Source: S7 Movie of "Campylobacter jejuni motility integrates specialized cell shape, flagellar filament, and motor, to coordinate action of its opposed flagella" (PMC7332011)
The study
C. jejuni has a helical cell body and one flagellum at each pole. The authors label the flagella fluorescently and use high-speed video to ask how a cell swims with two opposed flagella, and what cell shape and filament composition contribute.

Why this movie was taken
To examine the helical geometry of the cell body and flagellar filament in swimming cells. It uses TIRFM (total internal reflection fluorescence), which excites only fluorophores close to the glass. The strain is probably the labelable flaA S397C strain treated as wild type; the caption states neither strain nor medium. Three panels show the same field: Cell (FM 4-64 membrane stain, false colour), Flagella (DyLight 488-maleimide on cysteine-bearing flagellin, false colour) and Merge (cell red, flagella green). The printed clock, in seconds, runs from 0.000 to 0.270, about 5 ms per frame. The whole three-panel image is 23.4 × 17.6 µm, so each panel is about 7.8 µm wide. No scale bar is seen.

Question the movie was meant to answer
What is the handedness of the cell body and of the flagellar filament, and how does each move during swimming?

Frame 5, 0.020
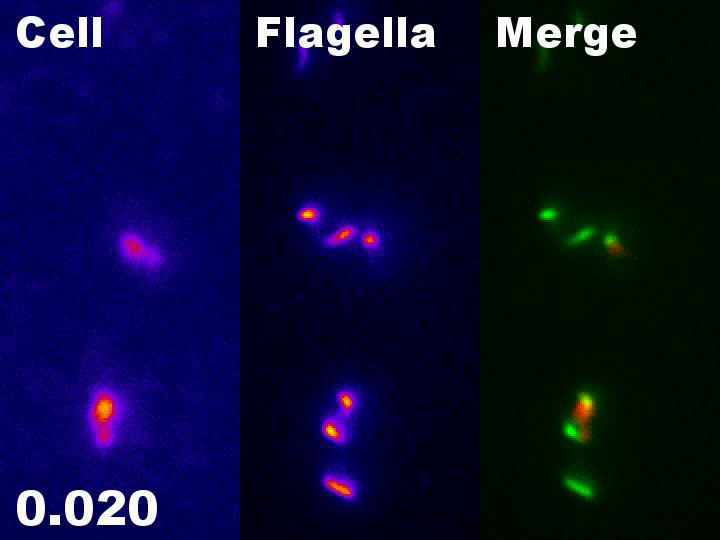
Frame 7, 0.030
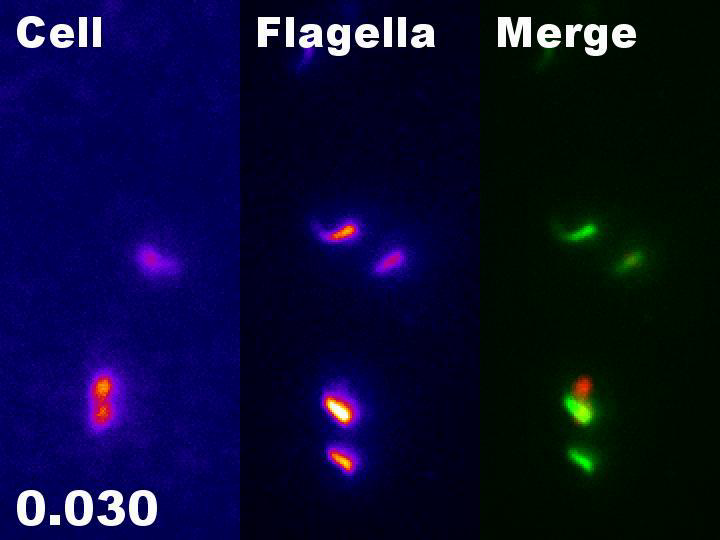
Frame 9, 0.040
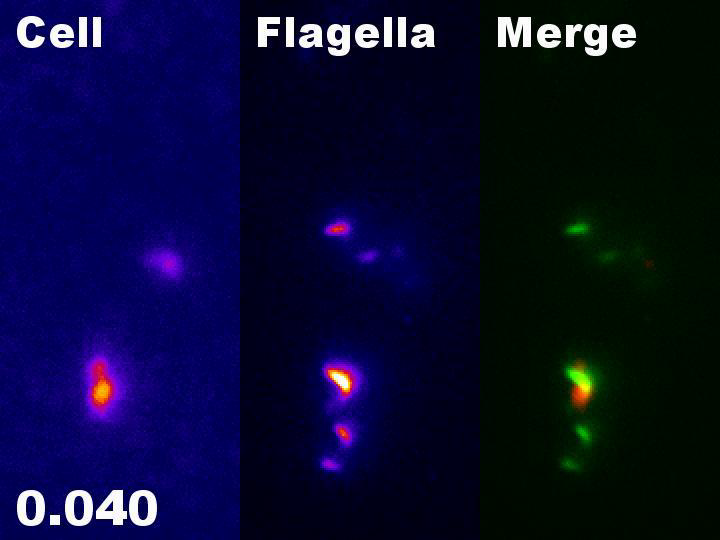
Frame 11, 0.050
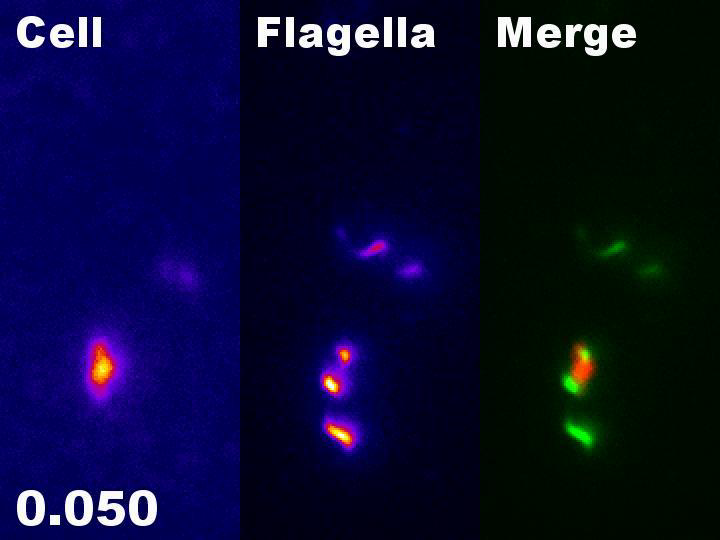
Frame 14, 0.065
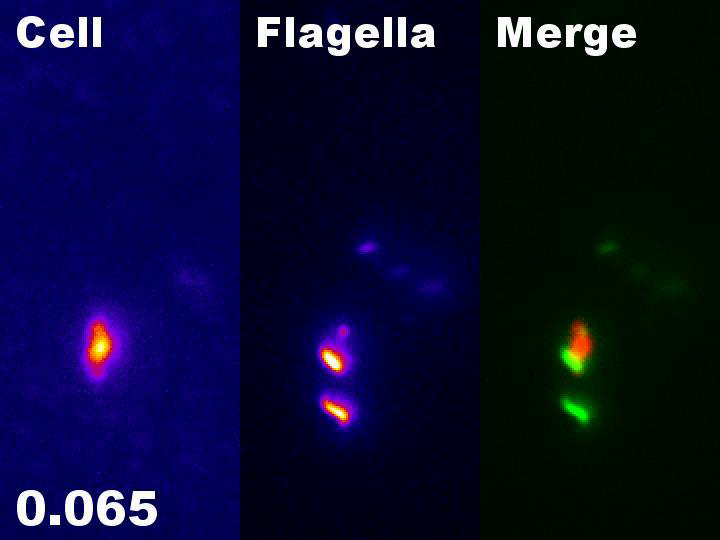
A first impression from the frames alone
Two filament sections at opposite ends of one cell cycle in the same sense, one of them lying over the body. Frames: one flagellin stripe repeatedly crosses the membrane signal and another lies behind it. Both keep the same tilt and hand over in the same direction for the whole run, without reversal. Established: unwrapped filaments pushing from opposite poles would oppose each other. Inference: the leading filament is wrapped around the body and pushes the same way as the trailing one, which would solve the two-opposed-flagella problem. One long filament reaching past the rear pole is not excluded, because neither insertion point is resolved.

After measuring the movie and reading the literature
Front flagellum wraps the body and pushes forward
In one swimming bacterium, filament lying across the body and filament trailing behind it send waves backwards together at nearly the same rate, which fits the wrapped-flagellum swimming that the source paper already reports as its main result.

Campylobacter jejuni carries one flagellum at each pole. If both stuck outwards and turned alike they would push against each other. The first reader saw filament crossing the body and filament behind it moving alike, and inferred that the front filament is wrapped around the body and pushes the same way.

What this movie cannot test comes first: full encirclement, the insertion of each filament, and thrust. Everything below concerns one cell of the two in S7.

The observation holds. With the cell held still, the flagellin signal falls into two bands, one over the membrane stain and one behind, with a dim gap between and no filament resolved ahead. In both, stripes travel rearward for about 11 cycles in frames 3-46, peak at 51-52 Hz and slow together. Tilt has the same sign in 34 of 36 body blobs and 43 of 43 rear blobs.

The interpretation fits. Membrane lobes repeat at about 79 Hz, so the body stripe is neither colour leakage nor filament carried by the body. Direction could be aliased at this frame rate, but one wild-type cell in S4, filmed twice as fast, shows both sections at 50 Hz. One single-flagellum unwrapped cell has only the rear section and one wrapped cell only the body section. S6 shows oblique bands across a body plus free filament.

Against this, overlap alone proves little: in S9 a paralysed filament, which the authors say does not wrap, overlaps the body in some frames. The main rival, one long filament passing the rear pole, is disfavoured by the dim gap, by the combined length of about 3.6 um against about 1.7 um of label per filament, and by a body-to-rear phase shift of 0.13-0.22 cycle. That shift is weak: one of three intervals includes zero, and one within-section pair also moves.

None of this is new. The paper states that the leading filament wraps and both filaments thrust in the same direction; in the passage citing S7 it adds that both rotate at about the same rate to form a coherent, propagating wave, and Fig 3 shows the two equally tilted segments. Helicobacter suis was earlier shown with one bundle wrapped and one extended.

A side measurement remains: 16 of 20 stripe tracks move less than 10 um/s in the laboratory frame while the cell moves at about 50 um/s, near one pitch per turn. A two-dimensional spectrum gives faster waves, and this rests on one cell, so it is only a lead.

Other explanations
(1) One long filament from the front pole past the rear pole: about 5%. For: same tilt sign, near-equal rate; 1 of 3 body-rear phase intervals includes zero, and 1 of 4 within-section pairs (0.07, interval 0.01 to 0.16) also moves. Against: dim gap at the rear pole; 2 of 3 intervals exclude zero; the sections together span about 110 px = 3.6 um along the axis, against about 1.7 um of label per filament by the authors' tracing. Not excluded outright: a slow change in pitch could also shift the phase. (2) Filament beside the body without encircling it: about 2%. S9 shows that such overlap occurs. Against it here: the stripe crosses the membrane signal obliquely with the same tilt sign in 34 of 36 blobs for about 11 cycles. (3) Filament carried round by the body: unlikely, rates differ (52 against 79 Hz, or 121 Hz if aliased, or about 40 Hz if lobes count twice per turn). (4) Bleed-through or repeated frames: rejected. (5) Aliased direction: cannot be excluded from S7 alone; S4 at twice the sampling gives 50 Hz in both sections of 1 WT cell, and a forward wave would not fit swimming away from the free filament.

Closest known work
PMC7332011 (source, opened): the same result, from this movie; nothing is left as new in the finding as written. PMC6158295 (opened, passages): nearest independent paper; Helicobacter suis swims with the leading bundle wrapped and the lagging one extended; differs in species, in bundles rather than single filaments, and in phase contrast. PMC12820085 (opened, passages): Caballeronia wraps filaments like a screw thread in narrow channels and cites C. jejuni wrapping. PMC10790790 (opened, word search): C. jejuni speed and viscosity; the only passage returned was a motility method. PMC5711944 (search opening only): Pseudomonas putida polar tuft coiling round the body.

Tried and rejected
Single-pitch Fourier phase for the body section: frame-to-frame jumps and an inflated 65 Hz slope; replaced by template and band demodulation. Strict phase locking: tested, a small shift remains, too weak alone to show two filaments. S9 as a repeat: dropped, since its filament is said not to wrap. Blob segmentation after frame 42 picked up printed labels; excluded. Not run: tracing either filament to its pole (not resolved), following the upper cell (fades by about frame 14), measuring S2, S3 and S6, and any test of thrust.

